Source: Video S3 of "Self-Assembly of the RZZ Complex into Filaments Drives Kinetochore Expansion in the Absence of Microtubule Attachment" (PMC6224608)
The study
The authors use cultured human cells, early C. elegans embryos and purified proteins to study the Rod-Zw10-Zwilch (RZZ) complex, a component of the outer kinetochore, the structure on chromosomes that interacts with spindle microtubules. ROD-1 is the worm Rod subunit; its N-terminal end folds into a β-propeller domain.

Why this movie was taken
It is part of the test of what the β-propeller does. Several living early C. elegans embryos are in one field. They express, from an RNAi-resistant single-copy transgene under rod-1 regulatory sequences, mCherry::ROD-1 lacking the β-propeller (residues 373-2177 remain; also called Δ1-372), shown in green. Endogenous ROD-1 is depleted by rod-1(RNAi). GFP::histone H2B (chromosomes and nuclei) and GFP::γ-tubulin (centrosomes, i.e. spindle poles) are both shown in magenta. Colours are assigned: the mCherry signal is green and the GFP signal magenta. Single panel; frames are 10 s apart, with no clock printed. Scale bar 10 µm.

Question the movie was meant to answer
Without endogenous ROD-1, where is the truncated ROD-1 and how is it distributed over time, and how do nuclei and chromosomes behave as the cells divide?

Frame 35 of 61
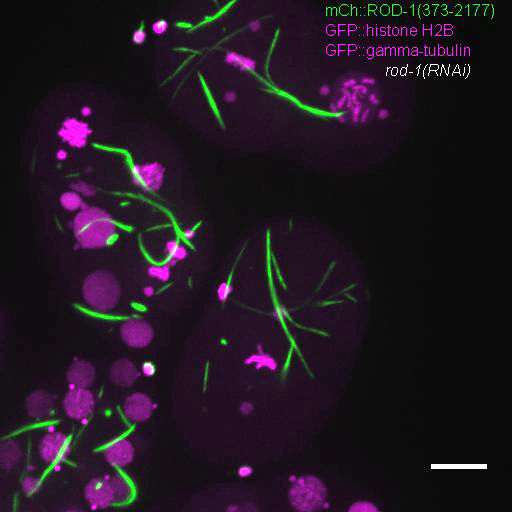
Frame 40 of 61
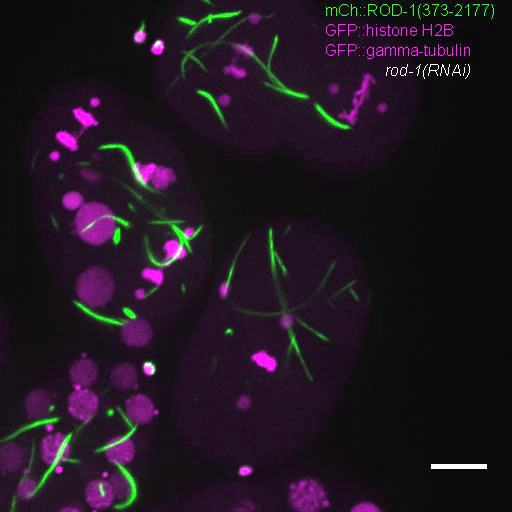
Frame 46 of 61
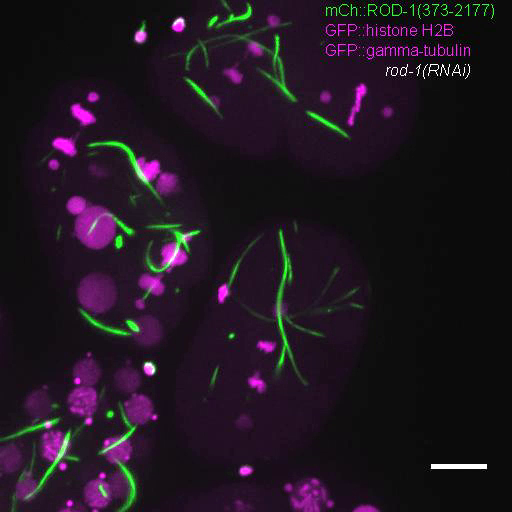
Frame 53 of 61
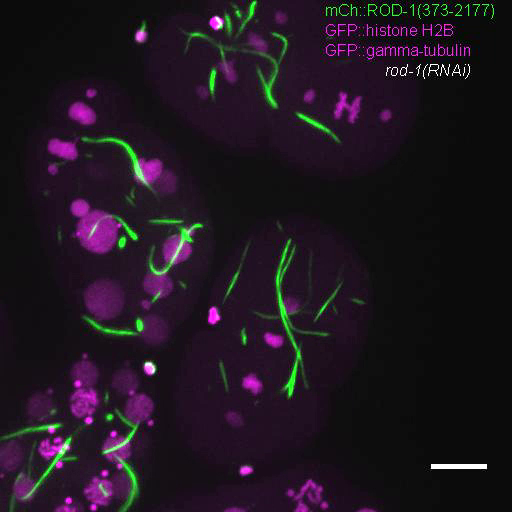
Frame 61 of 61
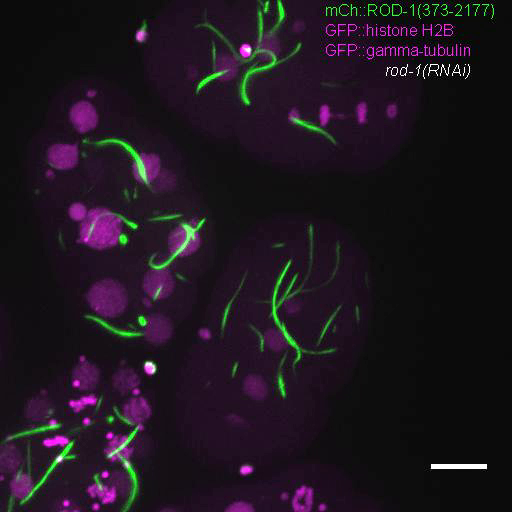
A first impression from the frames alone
A short free ROD-1 rod is taken up between a spindle pole and anaphase chromatin and stays with the re-forming nucleus. At frames 33-37 a short rod lies loose near the lower centrosome. By frames 38-42 it lies along the spindle axis, running from the centrosome to the separating chromatin. At frames 43-47 its inner end sits in a notch of a two-lobed chromatin mass, and at frames 49-61 it still overlaps the rounded daughter nucleus. Being small and initially separate, it tests pole association better than the large bundles do. Inference: it is captured by spindle or astral microtubules, perhaps through Spindly-dynein, and may indent the re-forming nucleus or become enclosed in it. This would be one way for a filament to get inside a nucleus. Projection of a rod above the spindle is the main alternative.

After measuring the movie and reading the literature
One small protein rod settles beside a nucleus
In one dividing worm-embryo cell, a short rod of truncated ROD-1 comes to lie between a spindle pole and the separating chromosomes and stays partly over the new nucleus, but only 2 of 7 short rods followed near dividing chromosomes approached a pole, and active capture or enclosure is not shown.

Two limits come first. The movie has no tubulin, envelope or depth information, so cause and enclosure cannot be tested. And where capture could be tested, the result is mixed: 2 of 7 short rods near dividing chromosomes approach a pole and 5 do not.

The rod itself is real and can be followed through the movie. It does not start loose at frame 33: from frame 1 it lies along the lower edge of the prophase nucleus. Its centre is 5.2-5.7 µm from the lower pole in frames 26-29 and 2.2-3.1 µm away from frame 42 to the end. It points at the pole within 8 degrees in frames 42-52. In frames 50-61, 62-85% of it lies over the rounded nucleus, while its outer end stays outside the outline.

Is it held there? Over frames 42-61 its position relative to the pole spreads by 0.41 µm, against 1.07 µm for a bystander rod in the same cell. Yet its frame-to-frame steps follow the pole no better than the bystander's do (0.28 against 0.29). Long-term holding is supported; tight coupling is not.

Is it pulled there? Much of the approach is shared with the bystander, and the excess is only about 1.3 µm in 80 s. A dot-like rod that began about 3 µm from another pole ends further away. One further rod does approach, turns, and ends curved along the outside of its daughter nucleus.

Spindly-dynein is the least likely mechanism. The missing domain binds Zwilch and Spindly, and the authors report no Spindly on these filaments, no pole clustering and no directed movement, citing this movie. Full-length filaments do cluster, through Spindly. With Spindly depleted, the paper's own panel shows a filament lying across both daughter nuclei, so such overlap needs no Spindly.

Indentation is not supported, because the chromatin was lobed before contact. Enclosure is undecided; the second rod argues for lying outside.

The best reading, for this one rod, is sweeping with the cytoplasm and mechanical holding between centrosome and re-forming nucleus, similar in kind to the co-movement of asters and cytoplasmic material in frog extract. That mechanism is inferred. Weak Spindly-independent attachment remains possible for two rods and would modestly qualify the paper's statement. Depth sections with tubulin and envelope labels, and scoring of many short rods, would settle it.

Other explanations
1. Projection coincidence, rod in another plane with no contact (about 15%). For: frames look like projections (Methods: 12 x 1 µm live stacks, maximum projections for other data); apparent shortening after frame 53 with a brighter peak fits tilt; step correlation is no better than the bystander's. Against: position relative to the pole is held for 20 frames.
2. Microtubule capture or alignment without Spindly (about 15%). For: 1-8 deg radial alignment in frames 42-52; 2 of 7 rods approach. Against: 5 of 7 do not, including one that began about 3 µm from a pole; no tubulin label.
3. Spindly-dynein capture (about 3%). For: full-length filaments reach poles this way. Against: the truncation removes the Zwilch/Spindly-binding part and SPDL-1 is reported absent from the filaments.
4. Enclosure in the nucleus (an outcome, not exclusive; about 10%). For: 62-85% overlap, inner tip up to 2.4 µm within the rim. Against: outer end outside in every fitted frame; the second rod ends outside. H2B signal along the rod is unreadable because rods appear in the red channel of the compressed file even away from nuclei.
5. Indentation by the rod (an outcome; about 5%). Against: lobes precede contact.

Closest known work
Nearest: PMC6224608 (opened; figures). Same: ROD-1 filaments meeting poles and overlapping daughter nuclei, even without Spindly (S4G). Differs: full-length filaments cluster through Spindly; truncated ones are said not to. Left as new: the detailed history of one short truncated rod, and a second that wraps a nuclear rim.
PMC7759381 (opened): in frog egg extract, organelles, F-actin and keratin move together with asters. Same: passive cytoplasmic material moving with an aster. Differs: organism, scale, cargo.
PMC8776997 (opened): transfected plasmid DNA enters nuclei at telophase. Same: uptake of foreign material as the envelope re-forms. Differs: DNA, electron microscopy proof.
PMC5818066 (opened): C. elegans RZZ, NudE and dynein at kinetochores; no poleward streaming in controls; no filaments at poles in the passages read.
PMC5552355 (abstract opening only): dynein-mediated organelle transport in the worm zygote; different cargo.

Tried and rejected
Step-level coupling to the pole: tested and negative. Frames 27-34: rod and bystander steps both anticorrelate with the pole (-0.44, -0.43), uninformative. Interphase nuclei as drift references: the first tracker failed, the second was noisy, so a bystander rod was used. Automatic tracking lost the candidate after frame 38 and the ellipse rod at once; the hand-seeded track of a check was used. H2B dip along the rod: unreadable from channel bleed. Notch as imprint: rejected. The second rod's automatic track merged with chromatin after frame 43, so its later position is visual only. The 7 rods were chosen by eye near dividing chromosomes, not a complete sample, and starting distances differ.

